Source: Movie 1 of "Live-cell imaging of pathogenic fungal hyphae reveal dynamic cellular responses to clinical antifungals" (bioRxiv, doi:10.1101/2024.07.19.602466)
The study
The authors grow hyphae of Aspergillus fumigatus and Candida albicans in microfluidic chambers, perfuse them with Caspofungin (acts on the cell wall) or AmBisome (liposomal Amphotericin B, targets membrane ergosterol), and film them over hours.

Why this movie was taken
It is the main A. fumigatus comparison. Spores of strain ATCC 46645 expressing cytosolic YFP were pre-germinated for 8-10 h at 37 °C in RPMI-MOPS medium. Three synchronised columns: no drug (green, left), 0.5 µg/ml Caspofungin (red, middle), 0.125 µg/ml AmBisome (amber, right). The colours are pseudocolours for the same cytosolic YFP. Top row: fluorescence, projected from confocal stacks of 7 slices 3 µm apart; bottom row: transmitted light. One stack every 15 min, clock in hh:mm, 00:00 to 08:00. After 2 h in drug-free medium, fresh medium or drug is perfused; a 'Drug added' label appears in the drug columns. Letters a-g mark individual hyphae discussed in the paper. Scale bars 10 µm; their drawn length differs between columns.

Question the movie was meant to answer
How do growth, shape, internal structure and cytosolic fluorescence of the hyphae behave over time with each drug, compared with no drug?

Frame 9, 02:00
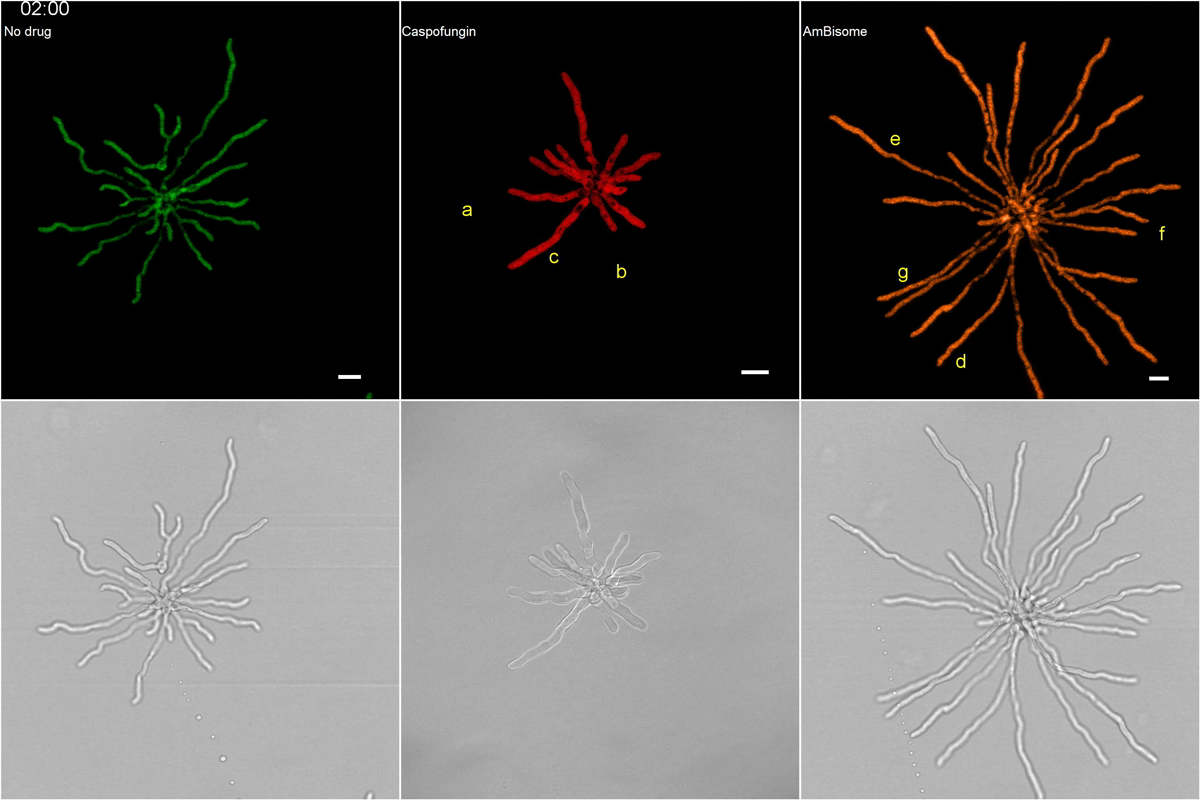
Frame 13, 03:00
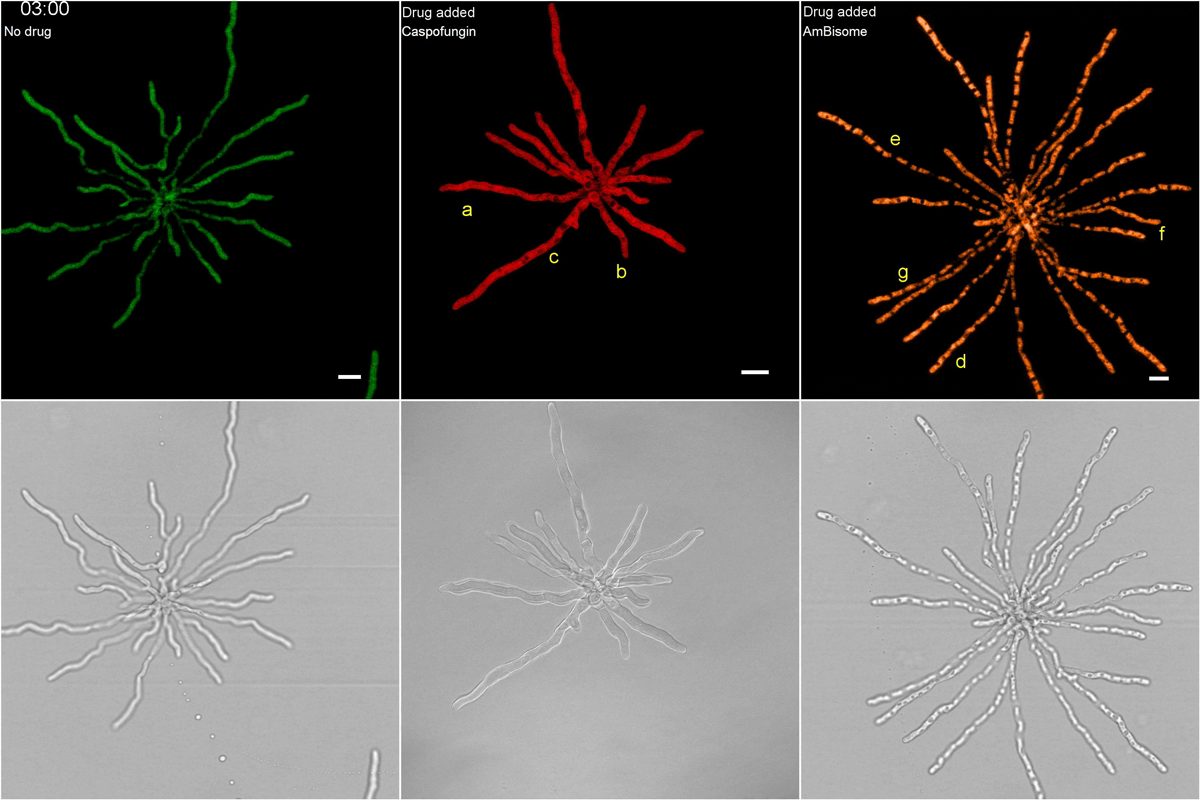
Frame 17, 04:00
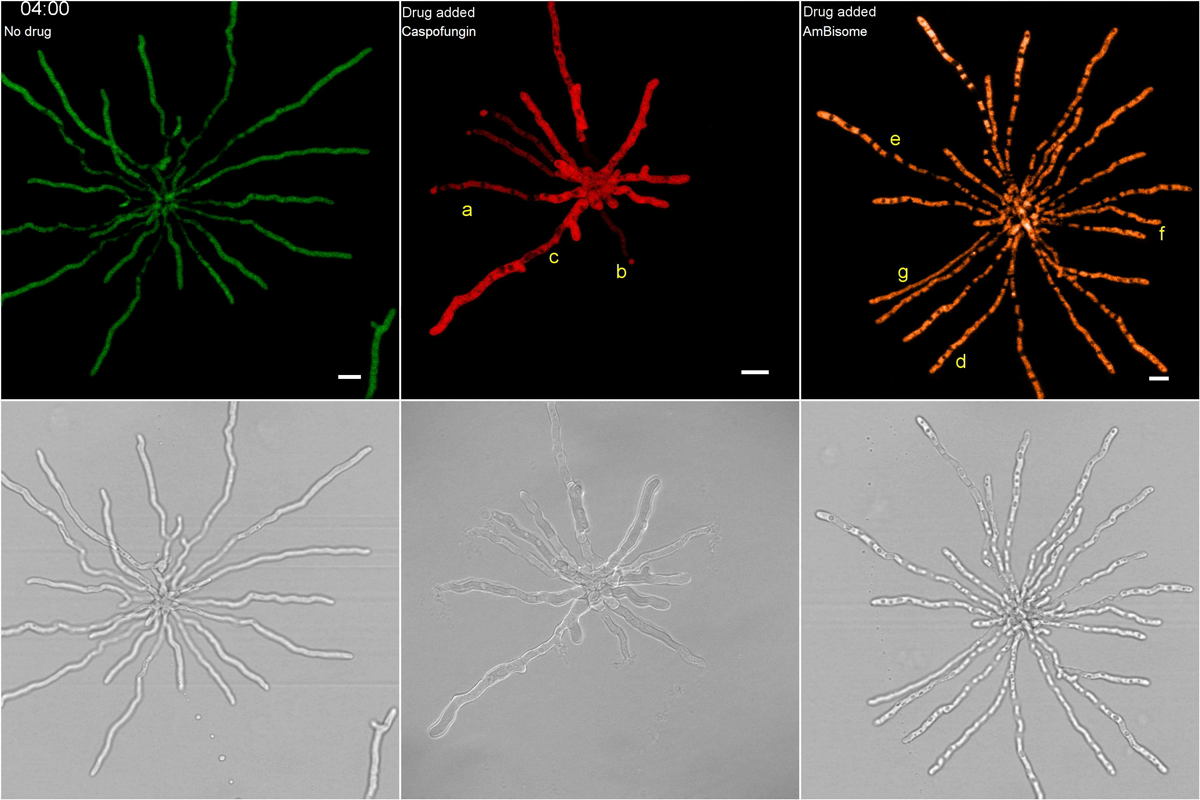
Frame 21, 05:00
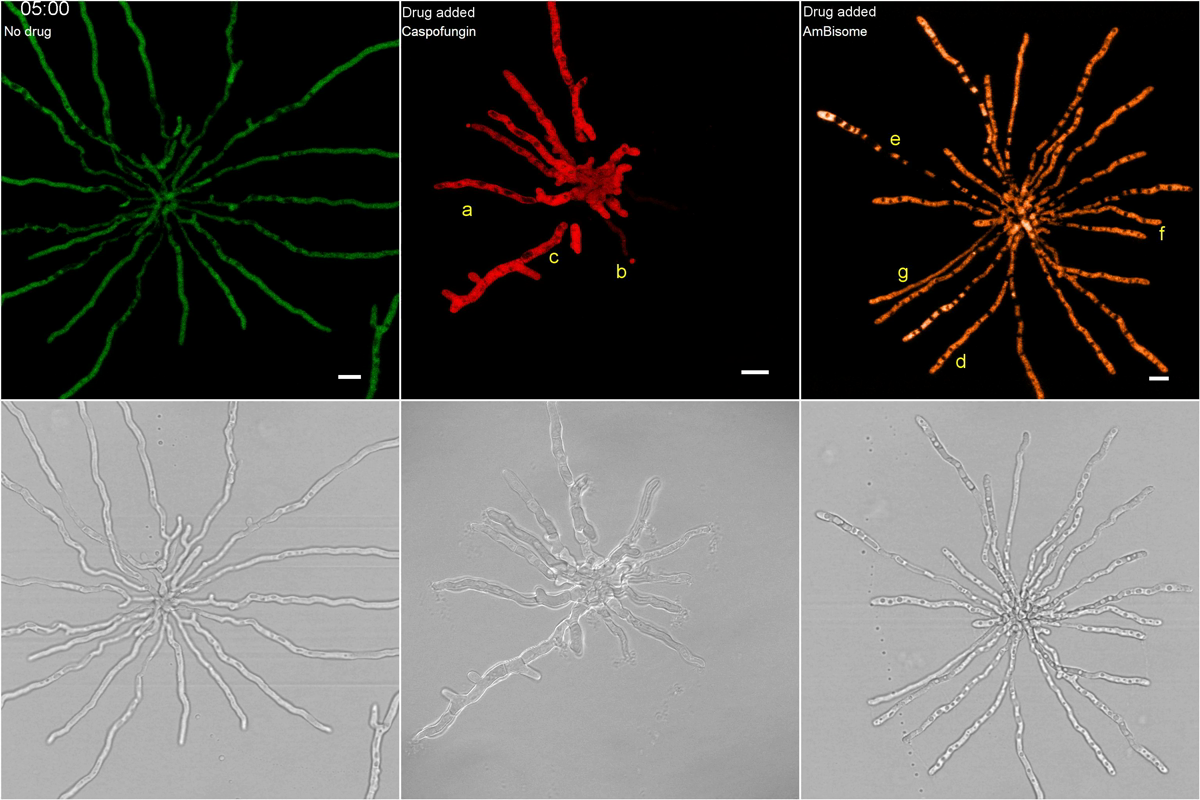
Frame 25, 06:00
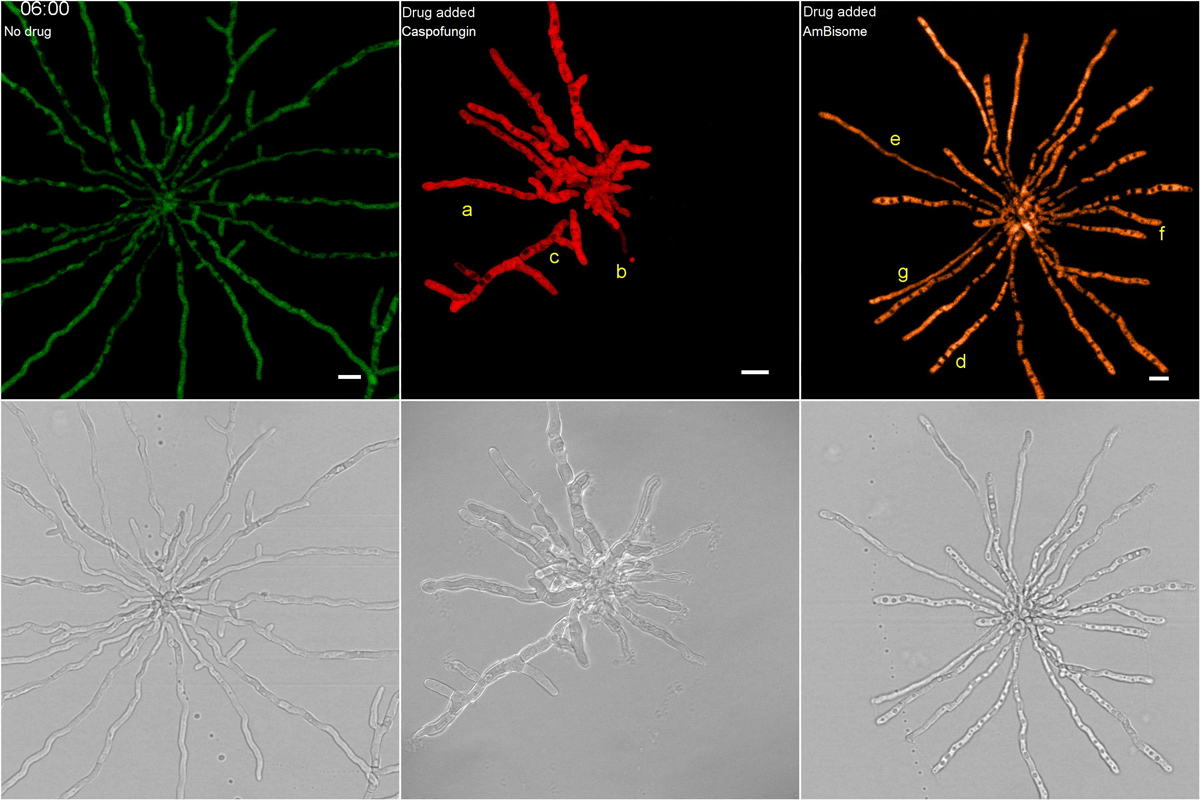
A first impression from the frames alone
Cytosol is lost and restored within about 15 minutes, far faster than in a. The longest upward hypha dims at 03:30 and largely recovers by 03:45; a proximal segment of c dims at 03:45 beside escaping debris and mostly refills by 04:00. Hypha a needs well over an hour. Inference: there are two recovery modes, a fast hydraulic one with the wound sealed and the septal pore still open to a pressurised neighbour, and a slow one behind a plug. Loss of cytoplasm before a rapid reseal would be a pressure-release event rather than death.

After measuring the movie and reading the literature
Burst hyphae refill gradually rather than within minutes
Five compartments in one caspofungin-treated colony lost more than half of their fluorescent signal when they burst and regained it over about one to two hours on overlapping time courses, and in the two cases that test it cleanly the neighbouring compartment did not visibly lose fluorescence.

Caspofungin weakens the growing wall and compartments burst. The first reader saw two dim and apparently recover within 15 minutes, unlike hypha a, and proposed a fast refill through an open septal pore beside a slow plugged mode.

Some tests come out against a simple answer or cannot be run. Frames are 15 minutes apart, and images are standard-deviation projections of eYFP, so neither rapid flow nor a strict protein balance can be measured. Whether the neighbour pays for the refilling can be tested cleanly in only two of five events.

The bursts are real. The visible upward hypha falls to 44% at 03:30 and proximal c to 41% at 03:45, with debris beside c. Adjacent compartments brighten in the same frames. The no-drug colony shows only seven scattered tile losses, against 147 under caspofungin.

Recovery in Movie 1 is not a 15-minute event. One frame later the two stand at 61% and 54%; 80% takes 60 and 75 minutes, or somewhat less for c in fixed regions. Hypha a regains 29% of its loss in its first frame, as much as the upward hypha (31%) and more than c (22%). First-frame gains overlap in all five compartments measured. Later rates do differ: a and UL1 take about 120 minutes and stay thin, so five events cannot exclude two classes. A true one-frame recovery does exist in Movie S2 hypha a, after a shallow 26% loss. Movie S3 recovers gradually.

All five compartments narrow by roughly a third; three regain their width in about 90 minutes. This fits pressure release, but turgor was not measured.

An open pore feeding YFP from next door predicts donor loss. The neighbour of the upward hypha rises 6.5% when the gain equals 24% of it, and that of a rises 9.4% against 50%. Hypha c is ambiguous: its distal neighbour falls 13% in a narrow region, yet rises 4.6% when the whole moving compartment is included, with slight dimming next to the septum. UL1 is within noise and UL2 untestable. In Movie S2 one presumed septal transfer is unmistakable: the donor loses 102k units, the dead compartment gains 69k and empties a frame later.

Partial loss, resealing and mainly self-contained recovery is the best account, but the mechanism is inferred, and unquenching of eYFP may supply part of the first rebound.

The paper already reports resuscitative growth, a 15-75 minute range and c at 03:45; the published version counts 33 of 81 tips. A. niger compartments were known to survive partial cytoplasmic loss. Only the five curves and the limited donor test are extra.

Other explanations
1. Fast hydraulic refill through an open pore versus a slow plugged mode: about 15%. For: first-frame rebounds; the ambiguous distal neighbour of c; S2 hypha a recovers in one frame; a and UL1 are slower and stay thin. Against: equal early gain in a; no loss in the neighbours of the upward hypha and a. A donor that refills itself within 15 min, or passes water and ions only, would escape this test.
2. Optical: eYFP is pH- and halide-sensitive (established knowledge; a check gives titles only) and a thin hypha alters a standard-deviation projection across 3 um slices. About 25% as main cause of the first rebound. For: little donor loss. Against: debris and lasting narrowing. Not testable without another reporter.
3. Vacuole changes displacing cytosol: about 4%; dark holes do grow after lysis.
4. Focus, exposure, drift: about 1% for the dimming; but drift did alter one donor measurement.

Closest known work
PMC12884456 (opened in passages): published version of this study, nearest. Same phenomenon, same hypha c event, n=33. It times regrowth; it does not give signal or width curves or neighbour balance in the passages read. That small quantification from five compartments is all that is left as new.
PMC5519613 (opened in passages): A. niger compartments survive laser dissection of the second compartment (58%); survival depends on cytoplasm retained; plugging is proposed to help regain turgor. Same principle; different species and injury; no refilling curve in the passages read.
PMC11069582 (opened in passages): echinocandin tip lysis called fungicidal, limited by septal plugging, followed by intrahyphal growth; no refilling in the passages read.
PMC8376064, PMC10023807, PMC5745230, PMC5345055: not opened; search results only.

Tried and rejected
Focus, exposure and repeated frames. Two separate classes (overlapping first gains; N=5). Depth of loss as sole determinant (UL2 is deep but fast). An additional loss and refill in distal c at frame 23 (0.39>0.56) was excluded because the paper attributes the c apex to intrahyphal growth; its neighbour fell 8% between frames 24 and 25 (58.1k>53.9k). First S2 quantification discarded: background box and regions misplaced; redone in a check, whose background box is still slightly contaminated (at most 8 grey levels). My earlier statement that neither neighbour of c falls was too strong.

